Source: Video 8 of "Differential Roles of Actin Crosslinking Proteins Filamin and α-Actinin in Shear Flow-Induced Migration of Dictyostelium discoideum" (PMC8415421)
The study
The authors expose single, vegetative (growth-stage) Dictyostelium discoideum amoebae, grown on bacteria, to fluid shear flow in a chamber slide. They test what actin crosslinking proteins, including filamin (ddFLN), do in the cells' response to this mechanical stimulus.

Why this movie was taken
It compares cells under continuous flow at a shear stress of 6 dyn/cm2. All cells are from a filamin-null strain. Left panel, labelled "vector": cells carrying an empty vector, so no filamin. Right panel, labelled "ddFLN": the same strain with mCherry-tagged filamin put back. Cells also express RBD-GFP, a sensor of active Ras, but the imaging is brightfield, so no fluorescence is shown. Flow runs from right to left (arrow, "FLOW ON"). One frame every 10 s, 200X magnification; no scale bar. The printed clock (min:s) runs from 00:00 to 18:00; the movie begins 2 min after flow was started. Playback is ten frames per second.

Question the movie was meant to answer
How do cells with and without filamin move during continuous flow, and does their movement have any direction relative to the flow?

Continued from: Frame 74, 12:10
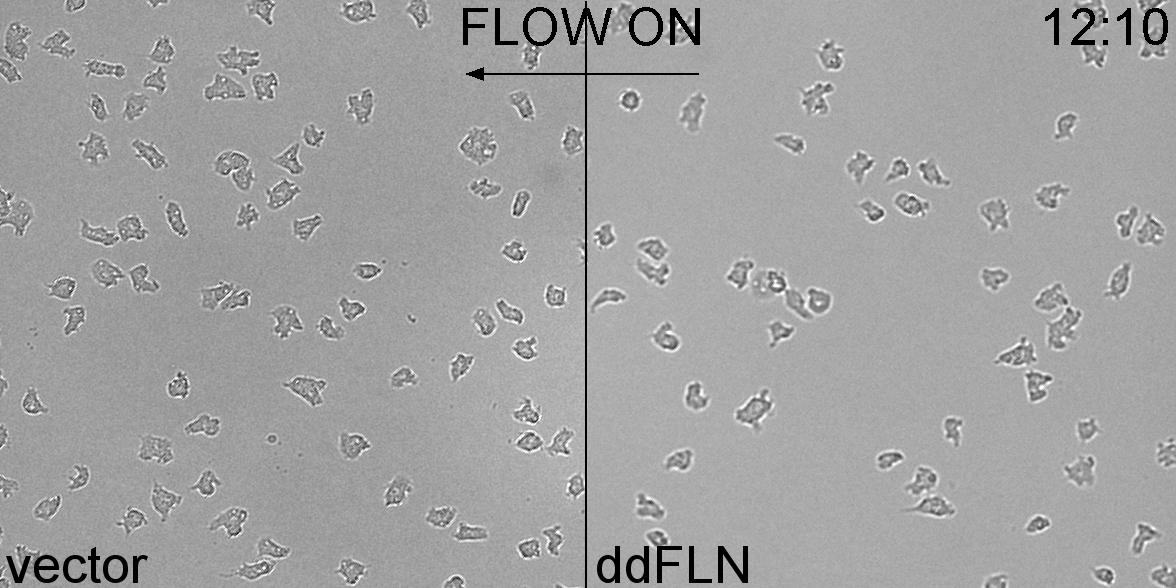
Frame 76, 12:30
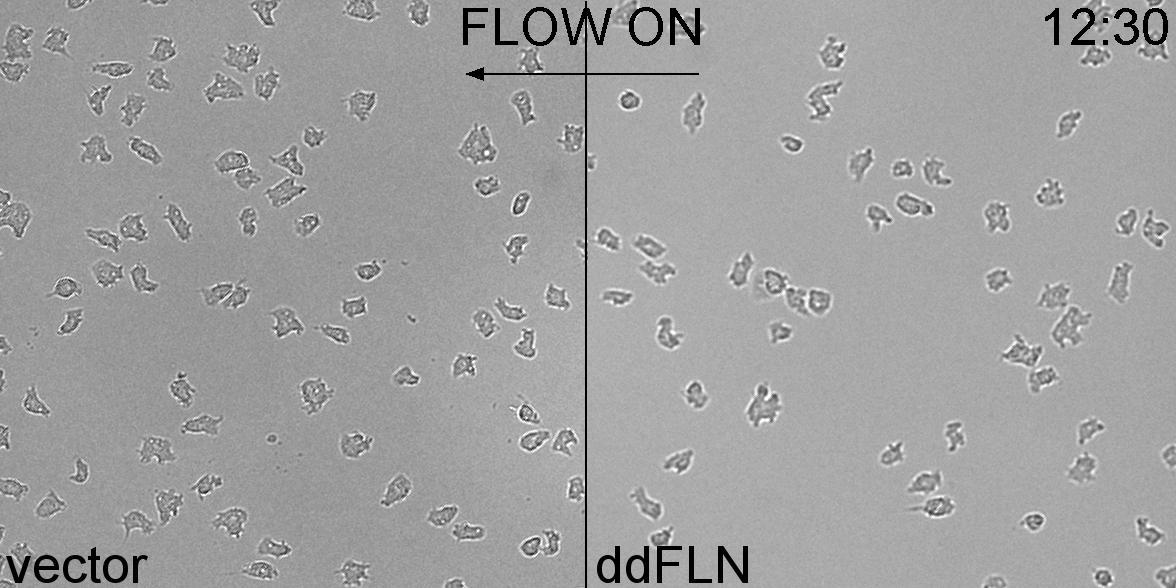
Over these 20 s, individual pseudopods turn over faster than the cells travel, so the interval shows the mechanics of a step more than its long-term direction. Several filamin-rescued cells gain about a quarter length upstream, but others reshape nearly in place. Some null cells advance comparably: a large one draws in its elongated ends and becomes a lobed, compact body about a quarter length upstream. Another shortens its downstream tail, again showing that rear retraction does not need filamin.

In the rescued population, an oval cell pushes a distinct knob upstream while its body barely moves, as if a front forms before the body follows. The large lobed cell instead grows paired lobes across the flow with a cleft between them, either competing pseudopods or a feeding cup, while its body edges upstream. Filamin therefore does not confine protrusion to the upstream side.

The refractile region broadens on the upstream part of the pale disc, probably the thick, active part of one live cell with the pale remainder as its thin skirt. A second cell lying on it is still possible.

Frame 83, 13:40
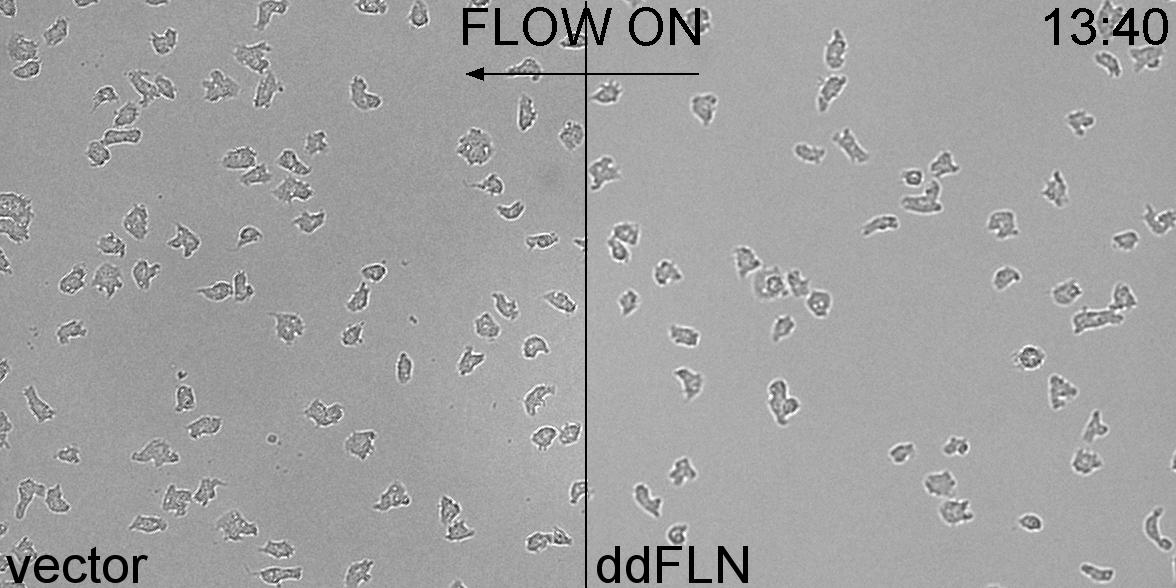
Filamin-rescued amoebae still lean upstream, most gaining about a tenth to a third of a cell length and the best a bit over half, but exceptions are more obvious. A small isolated cell slips downstream by about its own length, and two others converge as one advances modestly while its partner travels farther with the flow, until they touch. Filamin-null cells remain mixed: one climbs most of a length, another elongated cell drifts more than half a length downstream, and many stay put, consistent with a weaker bias rather than none.

The large rescued cell with paired lobes does not close its cleft as a simple feeding cup would. It throws out spikes, then resolves by 13:40 into a narrower two-lobed body about half a length upstream, which favours competing pseudopods. A neighbouring L-shaped cell similarly compacts while gaining ground.

A spiky null cell stretches into a crescent by 13:20, then retracts its thin downstream filaments while moving upstream. Filamin-independent contraction, probably by myosin II, can therefore complete a productive step, leaving consistency of direction as filamin's likelier contribution.

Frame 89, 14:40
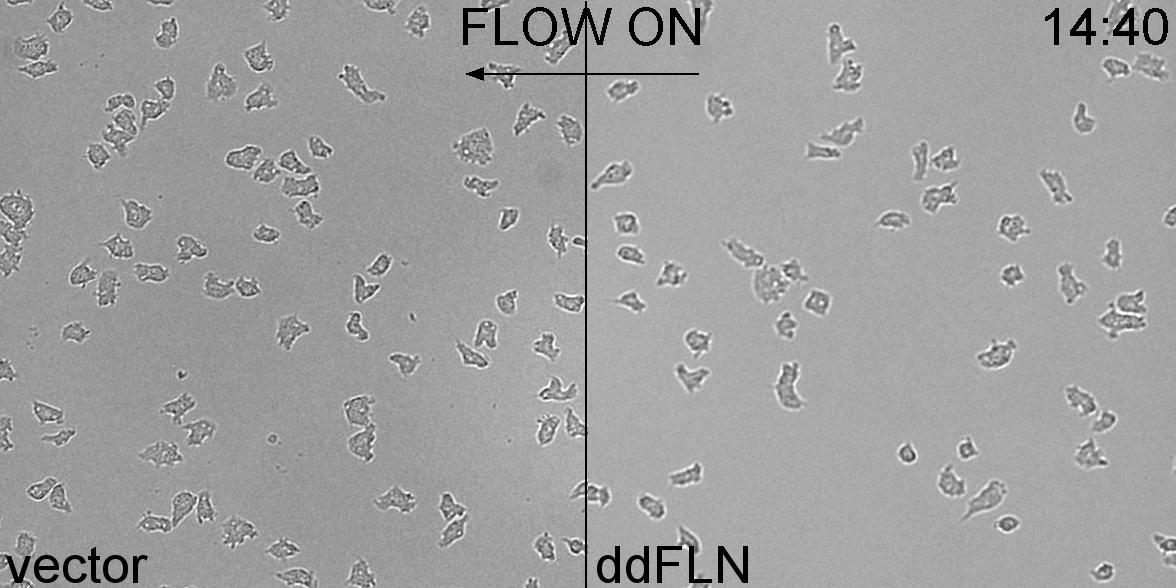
Filamin-rescued amoebae keep their upstream lean, most gaining up to a bit over half a cell length. Filamin-null cells also creep upstream by smaller steps, and one travels about a length steadily until it meets a neighbour, while another goes downstream. On average the two populations barely differ over this minute, which again fits filamin strengthening a weak bias rather than creating it.

Two rescued cells show opposite outcomes under the same drag. A star-shaped one elongates from about 14:20 and runs obliquely upstream by roughly a length, trailing a tapered tail, as expected if actin pushes the front while lingering adhesion holds the rear. A rounded one sends a thin downstream protrusion by 14:10, and its body follows by about a length. A small compact cell near the runner also slips downstream, whereas the isolated cell that had slipped earlier turns and climbs back. A protrusion preceding the body suggests active crawling with the flow, not just passive slipping, so the bias is probabilistic.

The refractile ring on the pale disc fades into one lobed, textured outline, favouring a single live cell whose thick body has respread.

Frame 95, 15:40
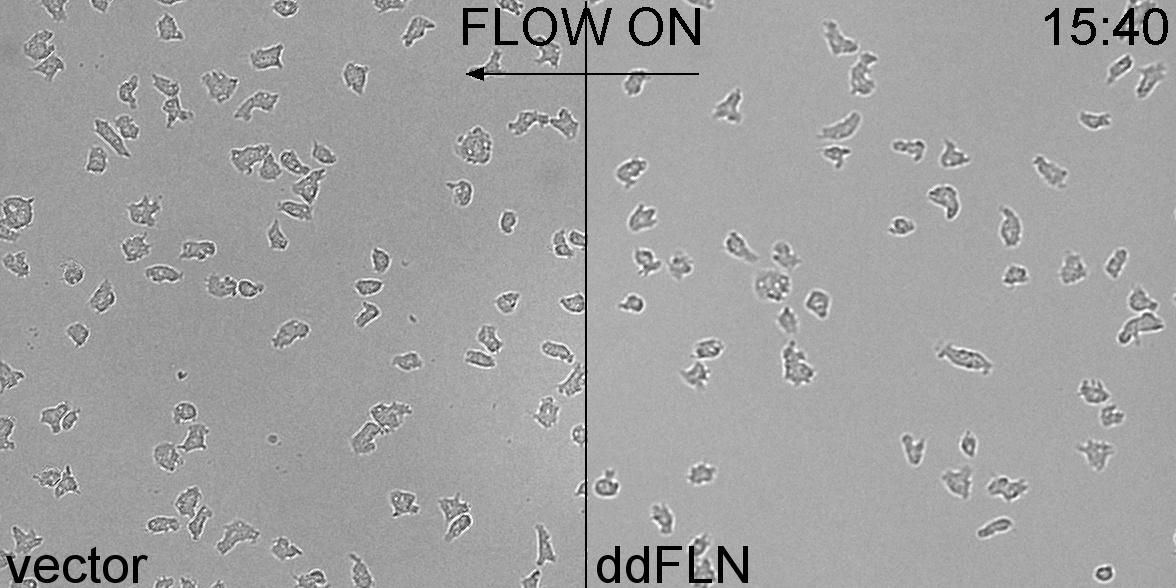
Filamin-rescued amoebae keep edging upstream, most by a fifth to about half a cell length, while filamin-null cells again manage smaller steps with wider scatter. Two cells show how little either genotype fixes direction. A null cell extends away from its partner and carries its body about one length upstream, steadily from about 15:00. The rescued cell that had turned with the flow keeps going downstream by about a length, stretching along the flow axis as it goes. Its elongation favours active crawling, though drag probably assists, and it shows that an established front can persist against the population's bias even with filamin.

The rescued runner that trailed a tapered tail retracts it by about 15:00, then becomes lobed without losing ground, as myosin II contraction after adhesion release would allow.

One null cell curls into a C around 15:00–15:20, and its cleft disappears by 15:30 as it becomes oblong. This could be a fluid-uptake cup closing or paired pseudopods merging; either way, such large-scale cortical shaping does not require filamin.

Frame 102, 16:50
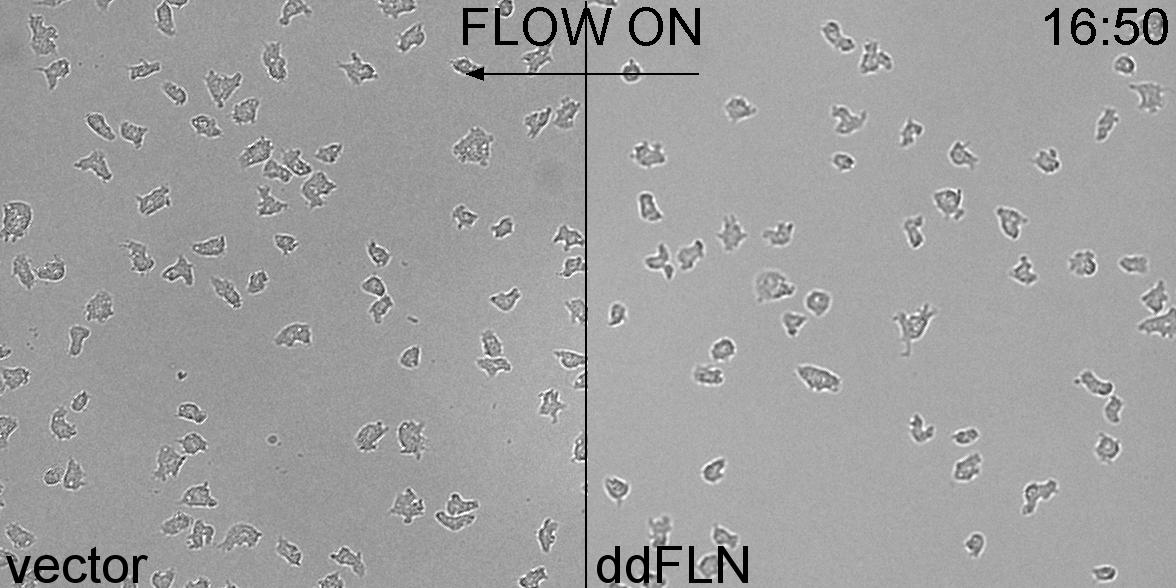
Filamin-rescued amoebae still lean upstream, most gaining about a fifth to half a cell length and one nearly a full length, while a few slip downstream. Filamin-null cells again show a weaker, more scattered upstream lean. One lobed null cell pulls free of its partner and shifts upstream by over half a length, but a small one moves almost a length downstream toward a neighbour.

The rescued cell crawling with the flow travels on by another length or more, then loses its polarity. It keeps its long shape until about 16:20, branches by 16:30 and stalls as a star by 16:50, with an upstream lobe and a thin sideways tail. Its dominant front has probably collapsed, letting rival pseudopods form. Such resets could give a filamin-dependent bias another chance to act, though this cell has not yet turned upstream. A spiky rescued cell does the opposite, elongating along the flow while edging upstream.

The disc-like cell is pale again on its downstream side by 16:50, with granular material gathered upstream, much as in its earlier bulging phase, which fits one cell cycling between spreading and contraction.

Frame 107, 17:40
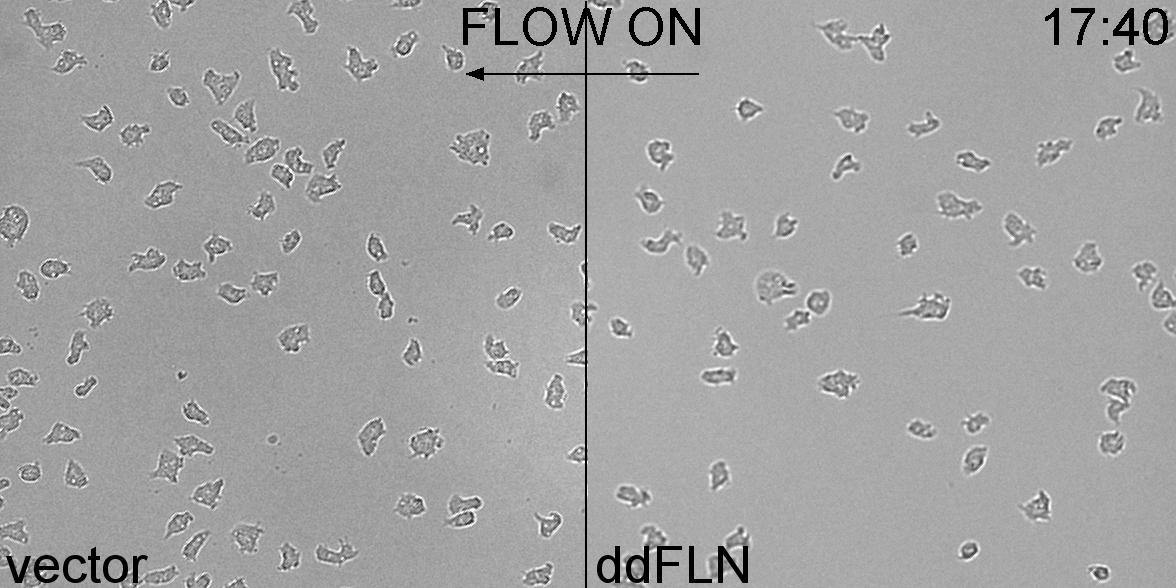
The rescued cell that had been crawling with the flow now turns against it, supporting the idea that a polarity reset lets filamin's bias act again. Its upstream lobe takes over by 17:00, the old sideways tail disappears, a thin tail trails downstream from 17:10, and the body ends about half a length upstream. Actin assembly has probably made that lobe the dominant front, while lingering adhesion draws out the new rear.

Most other rescued cells gain up to about half a length upstream. The elongated one keeps its long shape while advancing, then turns lobed and spiky, and an L-shaped cell compacts without gaining ground.

Filamin-null cells also lean upstream: several gain about half a length, many barely move, and one small cell slides downstream by about a length. The genotypes differ only modestly here, again fitting amplification rather than an absolute requirement.

The pale disc now has a lobed upstream margin, which weakly favours a living cell.

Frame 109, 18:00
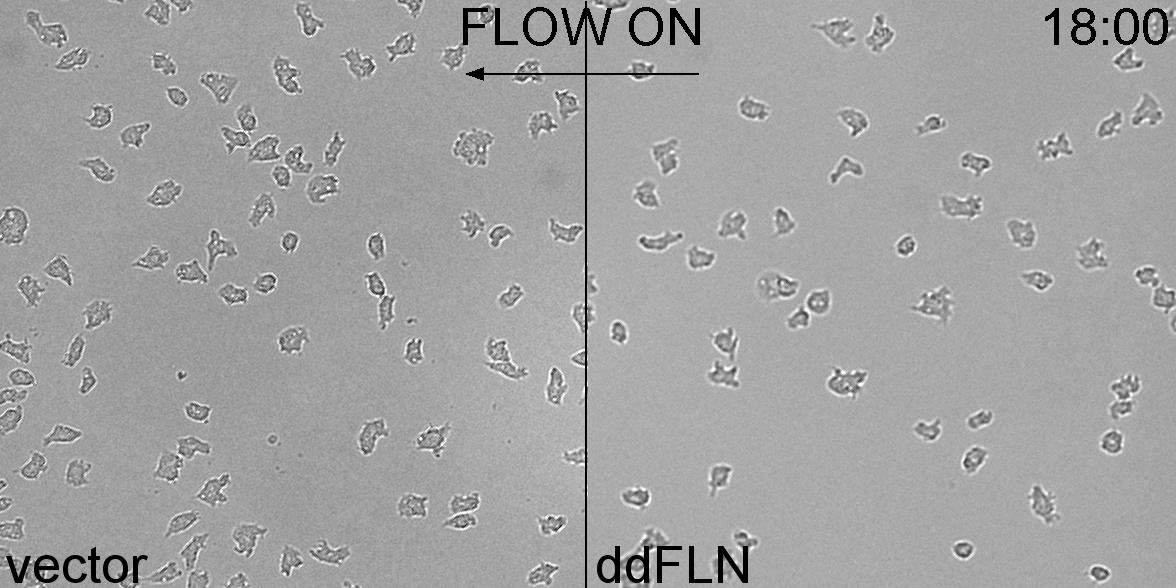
The filamin-rescued amoebae finish the movie still edging upstream. About a fifth of them gain a sixth to a quarter of a cell length in 20 s, while most shift less and one rounded cell slips slightly downstream. Most filamin-null cells reshape nearly in place, with a few small upstream steps.

The rescued cell that had turned against the flow shortens its thin downstream tail by 17:50 and is star-shaped by 18:00, having kept its position. Its lingering rear attachment has probably released under myosin II contraction, letting rival lobes form. A touching rescued pair separates, so adhesion between them was weak or temporary.

A null cell grows into a three-armed star by 17:50, and one arm then thins across the flow, again showing vigorous protrusion without a common direction. Across the movie, the cells fit filamin strengthening a weak upstream bias, perhaps by coupling cortical strain to pseudopod survival, without being needed for crawling. The pale disc has crept about half a cell length upstream since the start, while a round rescued cell beside it has not moved, so it is probably a live, unusually broad amoeba.

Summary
These vegetative amoebae crawl by repeatedly extending, choosing between and retracting pseudopods. Actin assembly presumably pushes lobes out, substrate adhesion holds them against the drag, and myosin II contraction frees the rear. At 00:00, two minutes into flow, both genotypes are attached and show no common alignment. Followed over the whole movie, both drift upstream: filamin-rescued cells by about 0.16 cell length per minute and filamin-null cells by about half that. The null lean is weak but present from the first minutes, hidden in short intervals by scatter. Through 04:30 the genotypes are not clearly separable; from about 04:30 to 12:10 rescued cells climb nearly three times as fast as null cells; from about 13:40 the contrast narrows.

Rescued cells climb in a ratchet: they stretch or branch, compact, then branch again while keeping the gain. Null cells protrude, retract tails and hold on too, so filamin is dispensable for crawling and attachment here. Filamin's crosslinks probably make the cortex's response to load more consistent, favouring upstream pseudopods. Actin, Ras activity and cortical strain were not visible, so that mechanism is inferred.

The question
Both populations crawl actively throughout, and both are biased against the flow, more strongly with filamin. About four-fifths of one-minute steps by rescued cells go upstream, against two-thirds for null cells, and upstream travel makes up about half versus a third of the path. Null cells are also about a fifth slower, but a similar speed gap is present in the study's no-flow movie, where neither population heads upstream. The weaker climb therefore mostly reflects poorer steering, with slower crawling contributing. Wild-type cells at the same stress, in a companion movie, climb about as consistently as the rescued cells. So the movie answers the question for direction, as a difference of degree. Limits remain: there is one field per genotype, the null field is more crowded, and upstream neighbours can partly shield cells from shear (PMC11592243). Brightfield also cannot show which rescued cells express filamin, so some that went downstream may lack it. The upstream heading is not universal either: vegetative cells elsewhere moved downstream at higher stress (PMC3919814).

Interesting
1. A rescued cell crawled downstream from about 14:10, stalled as a star by 16:50, then advanced upstream by 17:40. Loss of the old front may reopen cells to directional cues. Confidence is low, from one cell whose filamin level is unknown. Reverse the flow while imaging RBD-GFP and mCherry-filamin, and ask whether Ras patches disperse before the cell turns.

2. Rescued cells gained ground without lasting elongation or alignment with the flow. Flow may bias which pseudopods survive rather than build a stable front. Confidence is moderate, since the shape resets recur. Score pseudopod birth angle and lifetime in both genotypes, adding an adhesion marker or interference reflection.

3. Deep clefts formed in both genotypes: in a rescued cell at 12:30, resolving into two lobes by 13:40, and in a null cell at 15:00–15:20, closing by 15:30. A broad, disc-like rescued cell also formed refractile, ring-like bulges at its upstream side (03:40, 12:10–13:20) while creeping about half a length upstream. These could be competing pseudopods, ruffles or macropinocytic cups, which would share Ras and actin machinery with migration. Confidence in cups is low, and the rescued cleft argues against one. Image RBD-GFP with fluorescent dextran to see whether closure traps fluid.

